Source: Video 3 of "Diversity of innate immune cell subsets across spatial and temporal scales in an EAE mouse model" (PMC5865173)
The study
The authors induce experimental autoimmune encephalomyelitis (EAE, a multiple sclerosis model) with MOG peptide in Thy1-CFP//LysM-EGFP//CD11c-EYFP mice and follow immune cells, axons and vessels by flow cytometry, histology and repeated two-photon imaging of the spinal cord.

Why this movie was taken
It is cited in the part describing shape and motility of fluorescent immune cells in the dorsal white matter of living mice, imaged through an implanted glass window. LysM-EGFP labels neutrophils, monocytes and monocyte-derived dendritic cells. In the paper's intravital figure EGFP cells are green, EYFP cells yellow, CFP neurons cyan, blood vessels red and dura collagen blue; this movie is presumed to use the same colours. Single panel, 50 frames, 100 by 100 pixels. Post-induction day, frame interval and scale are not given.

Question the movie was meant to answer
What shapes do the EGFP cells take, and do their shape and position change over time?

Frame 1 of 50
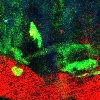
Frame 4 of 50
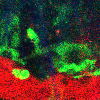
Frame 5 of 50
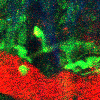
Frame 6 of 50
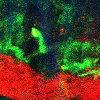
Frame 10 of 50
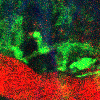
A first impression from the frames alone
The spindle cell passes from one side of an arching boundary to the other, into a nearly unlabelled space beside the vessel. Seen: the whole cell body is on the tissue-facing side of the strand in frame 1. Its front reaches the strand by about 5-9 and swells there, mass shifts forward through a thin stalk (8-12), the cell straddles the strand to about 20, and by 22-24 it lies wholly on the vessel side. Progress is slow while it straddles and faster afterwards. The notes treat the strand only as another cell's process. Inference: strand, vessel wall and collagen strand enclose a dark compartment, so the strand could mark the outer limit of a perivascular or subpial space, and the step could be a barrier passage distinct from crossing the vessel wall. Passing over or under the strand in depth remains possible.

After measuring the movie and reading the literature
Immune cell passes a thin strand beside vessel
In one film of a living inflamed mouse spinal cord, one green immune cell slides past a thin glowing strand into a dark gap beside a large blood vessel; its front waits briefly at the strand, but the film cannot show whether the strand is a barrier or whether the cell goes through it rather than over or under it.

Two tests that a barrier claim needs cannot be run on this movie: the strand has no identity label, and there is one plane per time point. What follows rests on one cell, one passage, and no repeat in four other movies.

The passage in the image plane is real. A green LysM-EGFP cell starts wholly on the tissue-facing side of a thin arching strand and ends wholly on its vessel side: its signal beyond the strand rises from 0 in frames 1-4, through about half near frame 17, to 1.00 by frame 23. Apart from sideways jumps in frames 4 and 29 the field is steady.

How it moves needs correcting. Tracking front and tail separately gives three steps. The front nearly stops at the strand for about seven frames, 1.6 falling to 0.3 px per frame, while the rear keeps coming and the front widens. The front then crosses at about 2.5 px per frame (1.6 at the strictest threshold) while the tail stays pinned some 17-20 px behind. Finally the tail snaps forward at nearly 5 px per frame. So slow progress while straddling is a held tail, not a held body. No local waist appears at the strand, and the neck of frames 8-12 lies above it, though the strand's own signal could hide a slight one.

Several results go against my reading. The front pause sits at the strand at all thresholds. The cell is slimmer in frames 18-20 than before, although it stays slim afterwards. Cell and strand dim together in a focus change that spares the left cell, so they probably share a similar depth; the tissue dims too, so this is coarse.

Against a strand-specific step, the same front stops again over the vessel edge in frames 24-28 and mass shifts round a bend later, though that edge may itself be an obstacle. Both comparison cells examined, in videos 1 and 2, pause or move mass through a neck without such a strand.

The strand is green, not blue on its left half, and meets bright cells at both ends; a cell process is the simplest inference. The dark strip resembles the gap beside the dorsal vein, but the blue fibre crosses it and the vessel unbroken, so no closed compartment is shown.

The authors present an ameboid cell changing shape. T cells at labelled pia and glia limitans are known. Ordinary migration past a neighbour's process is about 70% likely; true barrier passage about 15%.

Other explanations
1. True passage through pia, glia limitans or the edge of a perivascular/subpial space (about 15%). FOR: front pause and spreading, similar depth, whole-cell slimming, and a dark strip beside a large vessel like the gap beside the dorsal vein in Supplementary Fig 4. AGAINST: no boundary label; strand EGFP-like and meeting cells at both ends; no local waist; pauses elsewhere. The blue fibre runs unbroken from the tissue side through the dark strip and over the vessel, so a closed compartment is not shown.

2. Contact with a neighbour's process: the front stops to touch it, then goes round (about 12%). FOR: sideways brightening along the strand at x 46-53 in frames 5, 7 and 9-12. AGAINST: 1 event, and the brightening may be the cell front spreading into the sampled segment.

3. Overlay at clearly different depths (about 3%). FOR: single plane. AGAINST: shared dimming.

4. Registration, duplication or bleaching artefact (<1%): a check and the continuing static cells.

Entry into the vessel is not claimed: red under the cell in frames 21-31 is equal to or slightly below neighbouring lumen, and cells in the flow look similar, so over and inside cannot be told apart.

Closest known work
Nearest, opened in the relevant passages: PMC10511632. Same: spinal cord two-photon imaging, leucocytes crawling on and inferred to cross the pia, flattening before passage, and a subpial space by the dorsal vein at EAE onset. Differs: labelled boundary, CD8 T cells, three-dimensional data; even so, some flattened cells could not be placed above or below the pia.

PMC12504616, opened in passages: glia limitans reporter; CD8 T cells filmed crossing the glia limitans into the parenchyma. Differs: T cells, labelled boundary, inward direction.

PMC5865173 (source, opened): perivascular migration of EGFP cells.

Found by search only, not opened: PMC6250837 (neutrophil nuclear deformation), PMC9672103 (neutrophils along pericyte processes).

Left as new: only that one LysM-EGFP cell passes an unidentified strand toward the vessel, with a front pause; not a demonstrated barrier step.

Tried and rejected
Row-by-row width to find a waist: none at the strand, though the measure does find the neck of frames 8-12; strand signal in the same rows limits it. Whole-cell centroid as the measure of hesitation: misleading, replaced by front and tail at four thresholds. Red under the cell to decide over or inside the lumen: cannot discriminate. Strand deflection: none lasting. Shared dimming as a depth probe: coarse, limited by saturation and by tissue that also dims. Video 1 tail by threshold: jumps because background merges, so only the front and kymograph were used. Searches for border crossing by myeloid cells gave T-cell imaging and general neutrophil work. Not possible here: boundary label, z-stack, repeat passages.

